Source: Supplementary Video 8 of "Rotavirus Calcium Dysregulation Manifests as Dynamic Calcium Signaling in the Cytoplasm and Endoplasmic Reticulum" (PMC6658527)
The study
The authors make cell lines and human intestinal enteroids that stably carry genetically encoded calcium sensors, infect them with rotavirus, and film calcium over many hours.

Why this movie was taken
It belongs to the tests of drugs used to block store-operated calcium entry through the plasma membrane. Confluent MA104 cells (African green monkey kidney) express cytosolic GCaMP5G (green, brighter when calcium rises). Widefield fluorescence, three panels side by side, labelled left to right Mock, 2-APB (50 µM) and BTP2 (10 µM). The caption lists mock-inoculated cells, and cells infected with rotavirus SA114F (MOI 1) and given DMSO vehicle, 2-APB or BTP2, about 1 h after infection. It is unsure whether "Mock" means uninfected or infected with vehicle only. The printed clock runs from 0 to 16.93 h after the start of acquisition, which was about 2 h after infection. Stated rate 1 image/min; the file has about 340 distinct frames, so roughly 3 min per distinct frame is possible. Scale bars 50 µm.

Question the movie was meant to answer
How does cytosolic calcium behave over time in each panel, and does it differ between treatments?

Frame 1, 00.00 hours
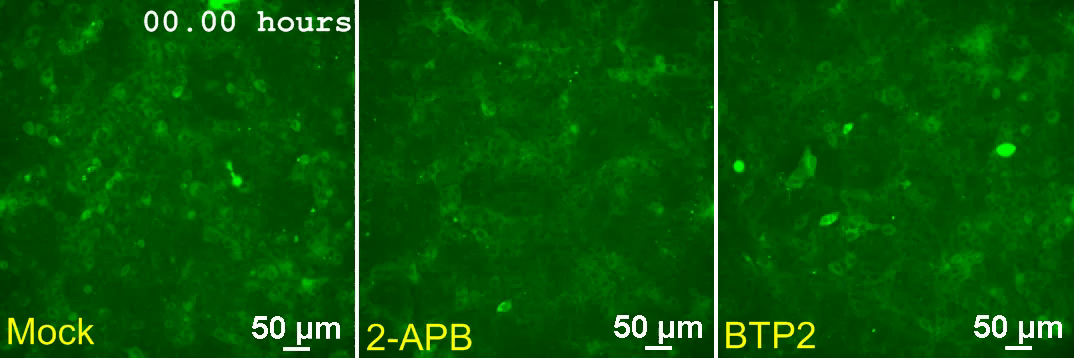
These MA104 kidney epithelial cells form a confluent sheet that keeps cytosolic calcium near 100 nM, far below the levels outside the cell and in the ER, because SERCA pumps load the ER and plasma-membrane pumps export the rest. When the ER empties, STIM proteins sense the loss and open Orai channels in the plasma membrane, which is store-operated entry. From other work, rotavirus exploits this: its protein NSP4 forms a calcium-conducting pore in the ER, and the resulting leak and refill raise cytosolic calcium, which supports replication. BTP2 blocks store-operated entry, while 2-APB also affects IP3 receptors and other channels, so the two drugs test how far any calcium signals depend on entry from outside.

About 2 h after inoculation, the cells are mostly at rest in all three panels: GCaMP5G is dim across the sheets, and some cells show a faint rim around a darker centre, as expected of a sensor largely kept out of the nucleus. Infected cells have probably only begun making NSP4. The few bright cells, including compact ones in the BTP2 panel, could be signalling, expressing more sensor or dying; a single frame cannot tell. Whether the Mock cells carry virus is unresolved, so their later behaviour needs cautious reading.

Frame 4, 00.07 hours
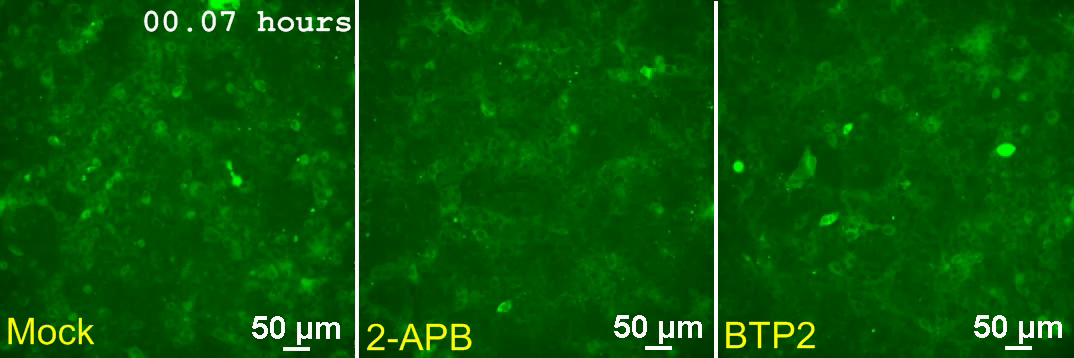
One cell in the 2-APB sheet raises its cytosolic calcium, while nearly all the others hold their resting level. It was dim at the start and about two minutes later, then its GCaMP5G brightens by the end of this roughly four-minute interval, with no clear spread to its neighbours. A rise that fast in a cell that stays in place fits calcium entering the cytosol better than new sensor being made. The source could be ER release, entry from outside, or both. Isolated spontaneous transients are known in resting epithelial cells, so at about 2 h after infection this one is not evidence of NSP4 activity. It probably means only that 2-APB has not silenced every calcium pathway, though a damaged, leaky cell would look similar until the signal is seen to fall.

The brightest BTP2 cells stay steadily bright, so they are more likely high expressers or unhealthy cells than cells in a brief transient.

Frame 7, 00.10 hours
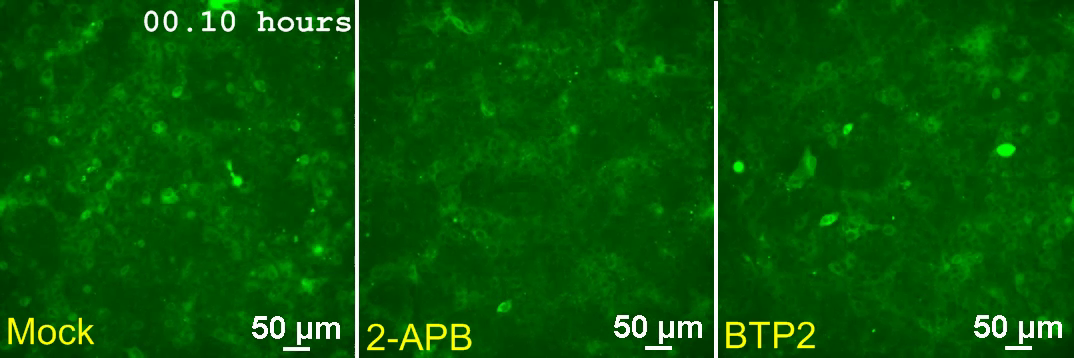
The 2-APB cell that had raised its calcium has now cleared it: its GCaMP5G falls back close to its neighbours' level within about two minutes. This settles the earlier doubt in favour of a transient, because a leaky, dying cell would not be expected to recover so quickly. SERCA and the plasma-membrane calcium pumps probably did the clearing, so they still work under the drug.

Meanwhile several separate Mock cells raise their calcium, one of them strongly, while the cells around them stay dim. With resting cells between them, they look like independent cell-by-cell events rather than a wave passing through the sheet. Brief IP3-driven ER release, topped up by entry, is a likely cause, but the movie does not show the source. Such early signals do not tell us whether Mock cells are infected.

BTP2 cells show no clear new transient, but one short interval is too little to credit the drug.

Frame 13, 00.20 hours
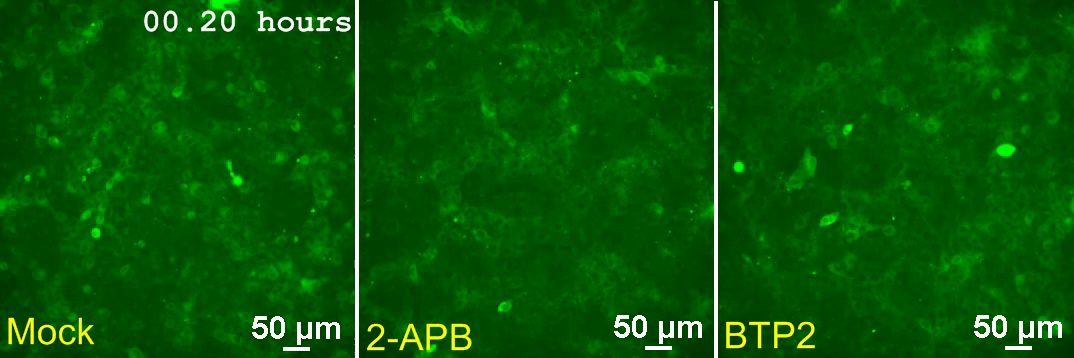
Mock cells keep firing brief calcium transients, each in a different cell. The cell that rose strongly at 0.10 h has largely cleared its calcium about two minutes later. A compact cell a few cell widths away brightens sharply at 0.17 h and is back near rest by 0.20 h; it stays visible as a dim cell before and after, so this is a real transient. A round cell that appears much farther off at 0.20 h has no dim cell under it beforehand, so it may be a loose cell floating past. The quiet cells between the firing ones support independent firing over a spreading wave. Rises this short mean that the pumps clear most of the load within a couple of minutes, and briefer transients could be missed. They probably reflect ER release that ends by itself. In other work, infected MA104 cells also fire discrete spikes, and cells without IP3 receptors still do so when infected (PMC10790754), so brevity alone does not tell IP3-driven release from NSP4.

One 2-APB cell also pulses at 0.17 h and recovers, so signalling under that drug is sparse but not abolished. BTP2 cells show no clear transient, and their bright cells remain steady. So few events cannot yet separate drug effect from chance.

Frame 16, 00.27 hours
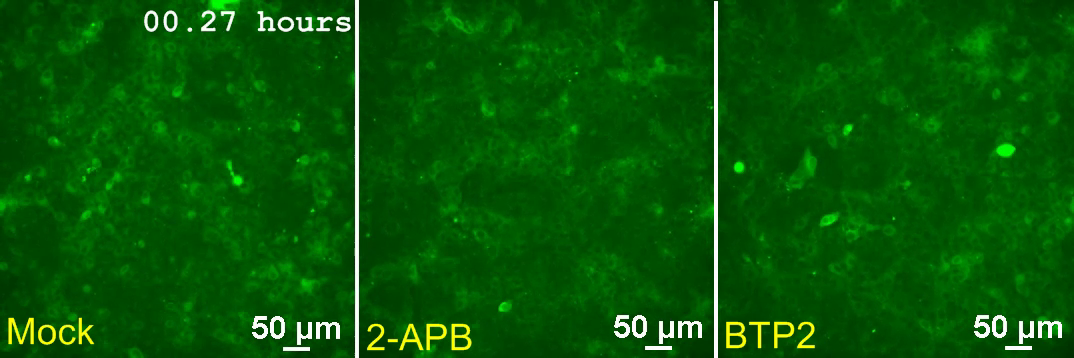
The 2-APB cells still fire brief, isolated calcium transients. One angular, apparently attached cell raises its calcium sharply at 0.23 h and is back near rest by 0.27 h, while its neighbours stay dim. Near the opposite side of that sheet, a small group of adjoining cells that was modestly raised at 0.20 h has also settled. This supports intact clearance under the drug and suggests that some calcium release or entry escapes block.

The Mock events are less certain. The round cell bright at 0.20 h is gone by 0.23 h, when a round one appears about 150 µm away and then vanishes. Neither leaves an obvious dim cell behind, so these are probably loose, rounded cells drifting through, or even the same one, rather than transients. A broader Mock cell that faintly brightens and recovers in place is a better transient candidate.

BTP2 cells stay quiet, with no sustained rise in any panel, but the sample remains small.

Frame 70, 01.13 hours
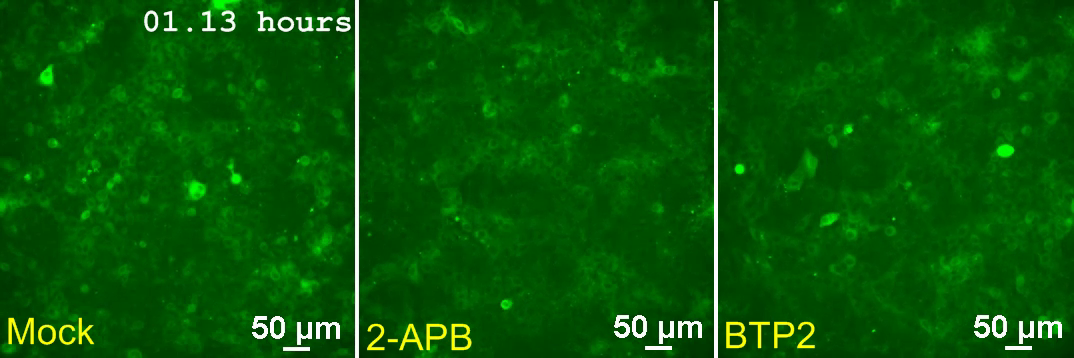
The Mock sheet now shows coordinated calcium signalling as well as single-cell firing. Several separate cells fire together at 0.33 h, and at 0.70 h a group cut off by the field edge, about 130 µm long, is high in one image only. At 0.97 h a compact patch of roughly twenty adjoining cells, about 140 µm across and all at rest two minutes earlier, raises its calcium together. By 1.00 h the patch has broken up, with central cells already dim while others stay high, and by 1.03 h all are near rest. This is best read as an intercellular calcium wave, although sampling is too coarse to show its spread or the cell that began it. In other work on rotavirus-infected MA104 cells, such waves come from an infected cell releasing ADP, which triggers IP3-driven ER release through P2Y1 in its neighbours (PMC10790754). That could apply here, but gap junctions or a dying cell remain possible, and one wave does not prove that Mock is infected.

Separate Mock cells also fire at 1.00 and 1.13 h. 2-APB cells pulse singly about every few minutes, most strongly at 0.77 h, but recruit no patch; BTP2 cells stay quiet. The contrast is suggestive, but rests on few events.

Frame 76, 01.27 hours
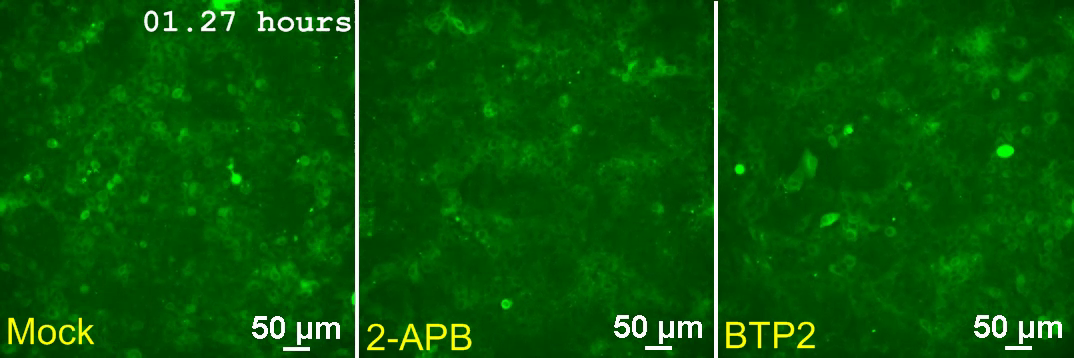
The Mock sheet produces a second, larger intercellular calcium wave. At 1.20 h several dozen adjoining cells in one corner raise their calcium together, having been near rest two minutes earlier, and they are back near baseline by 1.23 h. The patch has a sharp border, and many of its brightest cells sit along that edge while inner cells are dimmer. This fits a wave moving outward, with the rim near its peak and the centre already clearing, although uneven sensor levels could contribute. A faint spot inside the future patch at 1.17 h might mark the starting cell. Spread from a diffusing messenger such as ADP, with IP3-driven ER release in the responders, remains the likely mechanism, but the movie does not show it.

The two Mock cells firing at 1.13 h recover by 1.17 h. One 2-APB cell pulses alone at 1.23 h and recovers, with no response spreading to its neighbours. BTP2 cells stay quiet. A repeated wave confined to Mock strengthens the contrast, but whether that sheet is infected remains unresolved.

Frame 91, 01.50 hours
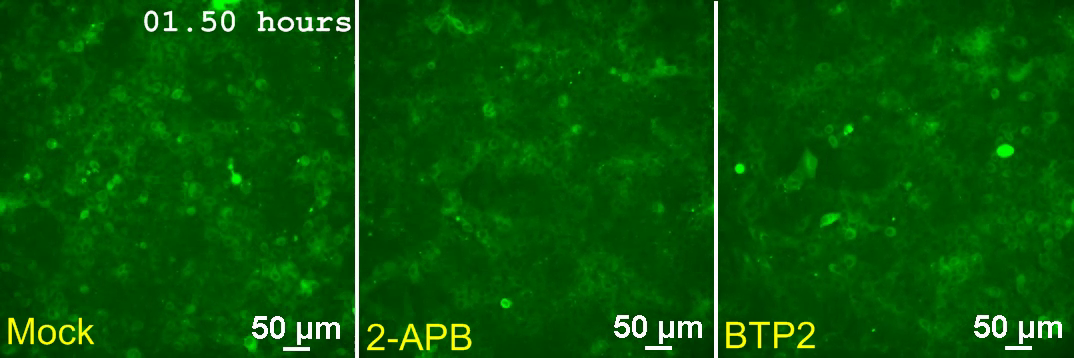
The Mock sheet produces more intercellular calcium waves, one of which is caught spreading, and the 2-APB sheet now shows a small one too. At 1.30 h a tight group of several adjoining 2-APB cells, about 90 µm across, raises its calcium together, then returns to rest by 1.33 h. 2-APB has therefore not abolished multicellular signalling.

At 1.40 h two well-separated Mock patches are active at once, a strong one at the field edge and a weaker one in the upper corner. Their separation suggests independent origins. By 1.43 h the edge wave's border has moved about 30 to 35 µm into cells that were at rest two minutes earlier, while the first cells have dropped to about half. This shows outward spread at about 0.3 µm/s, slow enough for a diffusing messenger. A few cells within that patch are still high, or high again, at 1.47 h, perhaps because they lie near the source; they settle by 1.50 h. At 1.43 h a small group in another corner also fires. Single cells pulse in both sheets, and one small Mock spot fires at 1.30 and again at 1.37 h, so its stores probably refill within minutes.

BTP2 cells stay quiet, consistent with block of entry but not proof of it.

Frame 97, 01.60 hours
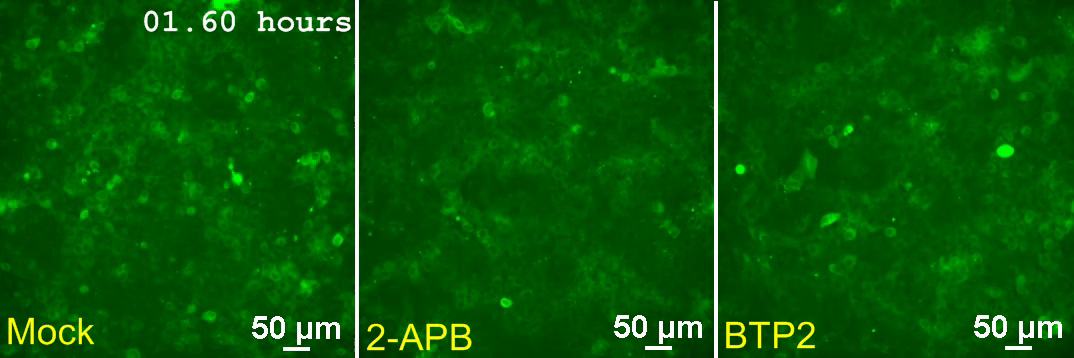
The Mock sheet draws a near-complete ring of high calcium, the first clear outline of an outward wave. At 1.50 h the cells of its upper corner are at rest; by 1.53 h a ring about 200 µm across, cut by the field edge, surrounds cells that are already dim, and by 1.57 h it has gone. If it began centrally after 1.50 h, its front covered about 100 µm within two minutes, so it averaged at least 0.8 µm/s. The same corner fired at 1.40 h, so its stores refill within about eight minutes. A few separate Mock cells also peak at 1.53 h and recover. Near one edge, a round cell brightens modestly at 1.57 h, then a few adjoining cells join it at 1.60 h, so it may have triggered them, though coincidence is possible.

The 2-APB sheet now produces a large wave too. At 1.57 h a corner patch of a few dozen cells, stretching about 270 µm along the field edge, raises its calcium from rest, brightest along its curved outer border, and is back near baseline by 1.60 h. That is as large as any Mock wave so far, so at this dose enough ER release or entry persists to support multicellular signalling. BTP2 cells remain quiet.

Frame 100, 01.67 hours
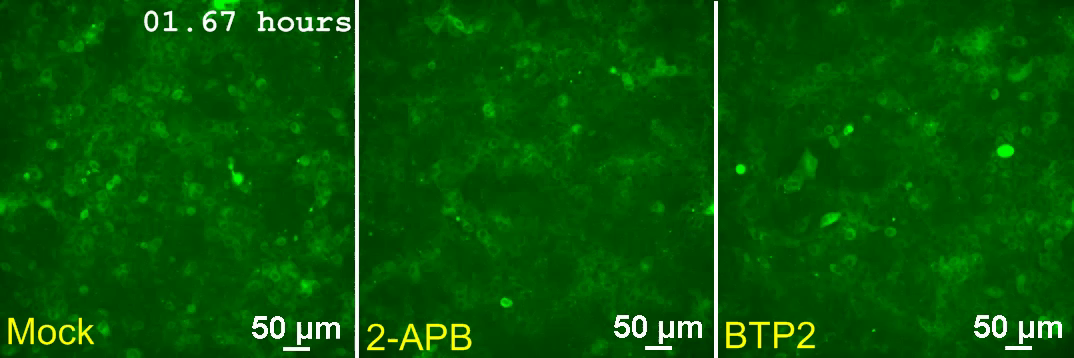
The Mock sheet returns to scattered, single-cell calcium firing. The small edge cluster that rose at 1.60 h has mostly cleared by 1.63 h without recruiting more neighbours, so whatever coupled those cells acted only locally; if it was a diffusing messenger such as ADP, little was probably released. The round cell I suggested as a trigger stays modestly bright through 1.67 h. That fits a slowly clearing source cell or simply higher sensor content, so its role remains unproven. Two other Mock cells that were high at 1.60 h also recover by 1.63 h, while a few separate cells rise at 1.63 h and settle by 1.67 h, again consistent with brief release and rapid clearance.

In the 2-APB sheet, a cell or small group at the field edge brightens at 1.67 h, and one cell in the upper part rises modestly. Neither has yet been seen to recover, so calling them transients is provisional. BTP2 cells remain quiet.

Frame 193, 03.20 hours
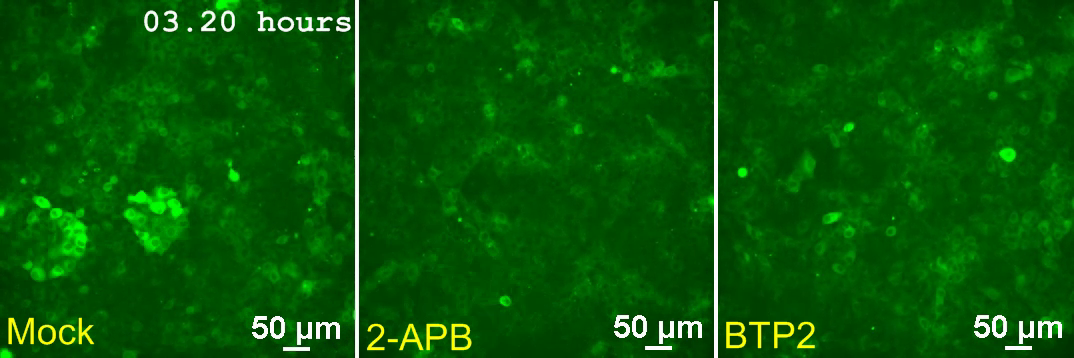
The Mock sheet keeps launching calcium waves from a few recurring sites. The upper corner fires at 1.77, 1.87 and 2.13 h, and at 2.53 h it produces the largest wave yet, an edge-cut patch at least 300 µm across that was at rest at 2.50 h; part of that corner is high at 2.60 h. The site at the opposite edge fires repeatedly too. Such recurrence fits fixed source cells that release messenger again and again. Smaller groups fire at 3.00, 3.07 and 3.10 h, then settle.

Two waves then start at once. Both regions rest at 3.17 h. By 3.20 h, one holds a partial ring of high-calcium cells around dimmer ones, and the other a more filled patch with bright margins. The ring's centre has probably peaked and begun clearing, while the filled patch may be at an earlier stage. Each spans roughly 120 to 150 µm; if the ring began centrally after 3.17 h, its front averaged at least 0.5 µm/s, compatible with a diffusing messenger such as ADP. One elongated cell from the 3.10 h group fires again on the ring's border.

The 2-APB sheet also makes waves, about 180 µm across at 2.13 h and about 270 µm along the edge at 2.30 h, and a faint edge-cut one at 3.17 h. BTP2 cells show none.

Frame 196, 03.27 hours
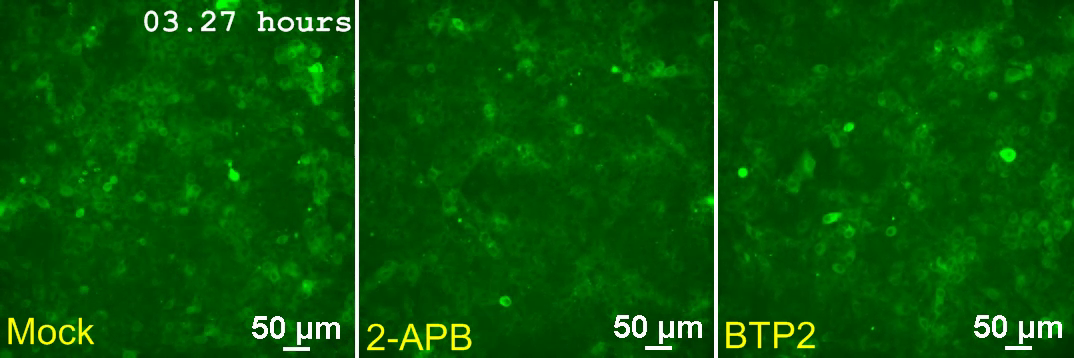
The Mock sheet ends both calcium waves within about two minutes. By 3.23 h the ring and the filled patch are near rest, including the elongated cell on the ring's border, and no larger ring of active cells lies outside either site. Each wave therefore seems to stop after recruiting a limited neighbourhood, as expected if one source releases a pulse of messenger that thins out or is degraded below the level needed to trigger release. A brief further advance between samples could have been missed. I suggested the filled patch was at an earlier stage, but it was not seen to become a ring, so that is unproven.

By 3.27 h another Mock group, roughly 400 µm away, has raised its calcium, strongly in a few cells and modestly around them. The quiet cells between suggest a separate source.

One 2-APB cell at the field edge pulses at 3.23 h and recovers without recruiting neighbours. BTP2 cells show no clear transient.

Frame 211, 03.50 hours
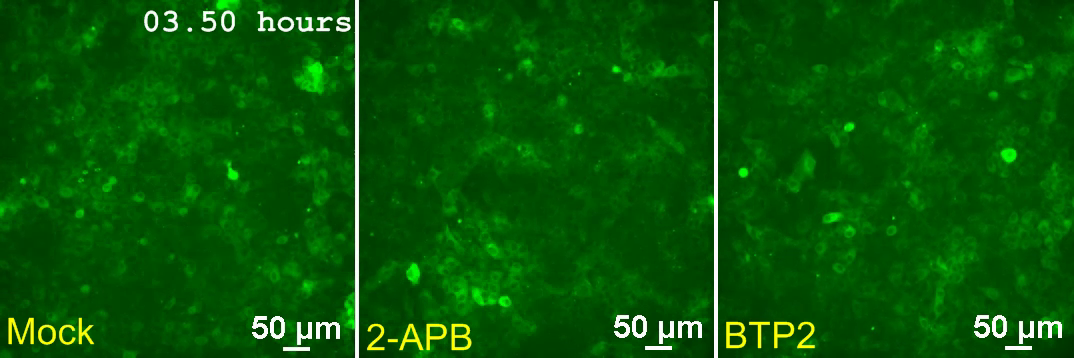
The Mock sheet re-fires the same cells within minutes. At 3.30 h the group that was high at 3.27 h has cleared, while a compact patch of roughly 20 to 30 cells and a separate cell or two nearby have risen from rest. This patch, about 130 µm across, covers nearly the same cells as the filled patch of 3.20 h, which were back at rest at 3.23 and 3.27 h. So these cells clear their calcium and can respond again within six minutes, and a persistent trigger cell probably lies among them. It is again filled rather than ring-shaped, so it may have been caught before its centre began clearing, or its spread may simply end there. All settle by 3.33 h, and no clear event follows through 3.47 h. At 3.50 h a group overlapping the 3.27 h site fires again, after about 14 minutes.

The 2-APB sheet also produces a patch at 3.50 h, more than 200 µm across and mostly modest in intensity, with one strongly raised cell just outside it. Multicellular signalling therefore still escapes this drug, whereas BTP2 cells remain quiet. The patch's recovery has not yet been seen.

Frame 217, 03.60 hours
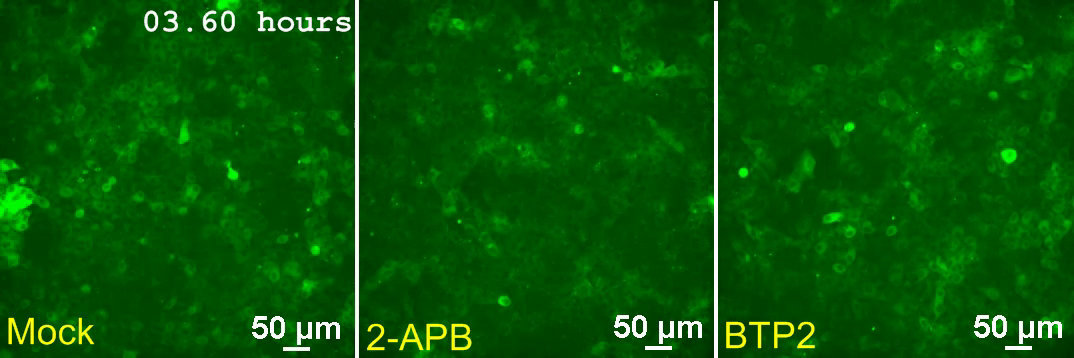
The Mock sheet fires calcium waves in quick succession from separate sites. The 3.50 h group clears by 3.53 h as a patch about 160 µm long rises well away from it; that patch settles by 3.57 h, and by 3.60 h another group is strongly raised at the opposite field edge, its recovery not yet seen. Quiet cells between sites favour several local sources over one travelling wave. A compact cell at one end of the 3.53 h patch is high again at 3.60 h while its neighbours rest. It may be a trigger cell, or simply a responder firing again within four minutes.

The 2-APB sheet completes its 3.50 h wave by 3.53 h, including the strongly raised outlying cell, so clearance remains fast. A second, edge-cut patch rises at 3.53 h and clears by 3.57 h around a steadily bright cell, possibly its source or merely a high expresser. BTP2 cells remain quiet, so multicellular signalling persists under 2-APB but is not seen under BTP2.

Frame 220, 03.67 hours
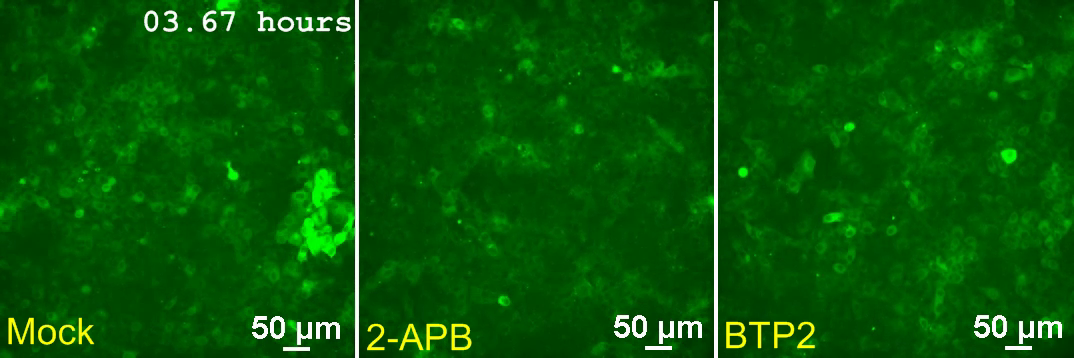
The Mock sheet clears one calcium wave and re-fires the site at its opposite edge. The group high at 3.60 h is near rest by 3.63 h, except for one cell at its inner margin that stays high, or peaks late, and settles by 3.67 h. A late peak there would fit a signal reaching the margin last. By 3.67 h a strong patch about 180 µm long has risen from near rest. It takes in almost all the cells that fired at 3.53 h, so the same neighbourhood was driven twice within eight minutes, as expected if one local source pulses repeatedly. Its brightest cells partly surround a dim pocket, while cells on one flank are only modestly raised. The pocket may be where the wave began and is already clearing, but poor responders or low sensor levels would look the same.

The compact cell inside this patch was bright at 3.60 h, between the two waves, and dim by 3.63 h. It could be the trigger firing early, or a responder pulsing alone. An elongated Mock cell also recovers by 3.63 h.

2-APB and BTP2 cells show no clear transient; over four minutes, that adds little about either drug.

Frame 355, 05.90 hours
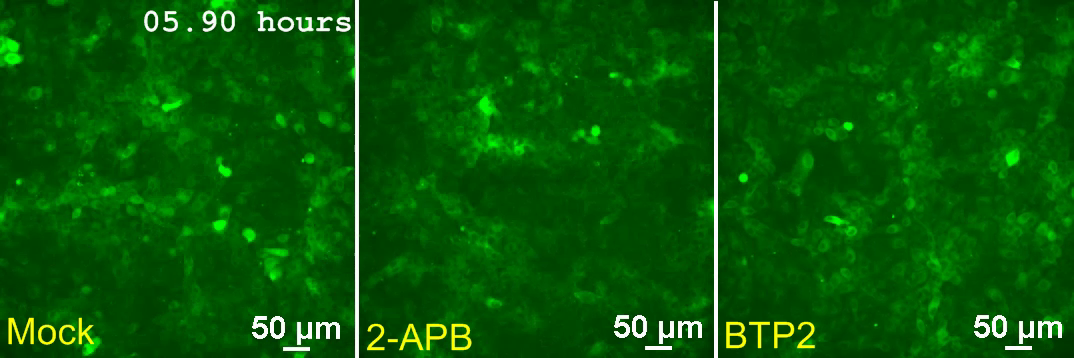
The Mock sheet has moved from intermittent calcium waves to almost continuous signalling. The sites at both edges keep firing, at 3.83 and 3.87 h, and at 4.33 h the right-edge region holds a clear ring about 300 µm long around dimmer cells. Active patches rise from about 17 per hour to about 54, and by 5.67-5.90 h, about 8 h after infection, every image shows active cells, often at several separate sites. Most still recover within minutes, so clearance works, but more cells seem to be triggering. A cluster in the upper middle contains high cells in each image from 5.80 to 5.90 h, through repeated firing or slow clearing. This escalation is what accumulating NSP4 would produce, so it favours Mock being infected with vehicle only, without proving it.

The 2-APB sheet escalates nearly as steeply, from a handful of patches per hour to 20 or more after 4 h. Its waves reach over 300 µm, as at 4.50 and 5.73 h; the latter clears by 5.77 h, and part of the region fires again at 5.80 and 5.90 h. At this stage 2-APB limits neither the size nor the recovery of waves.

BTP2 cells remain quiet, consistent with a requirement for calcium entry, though poorer infection or an off-target effect is not excluded.

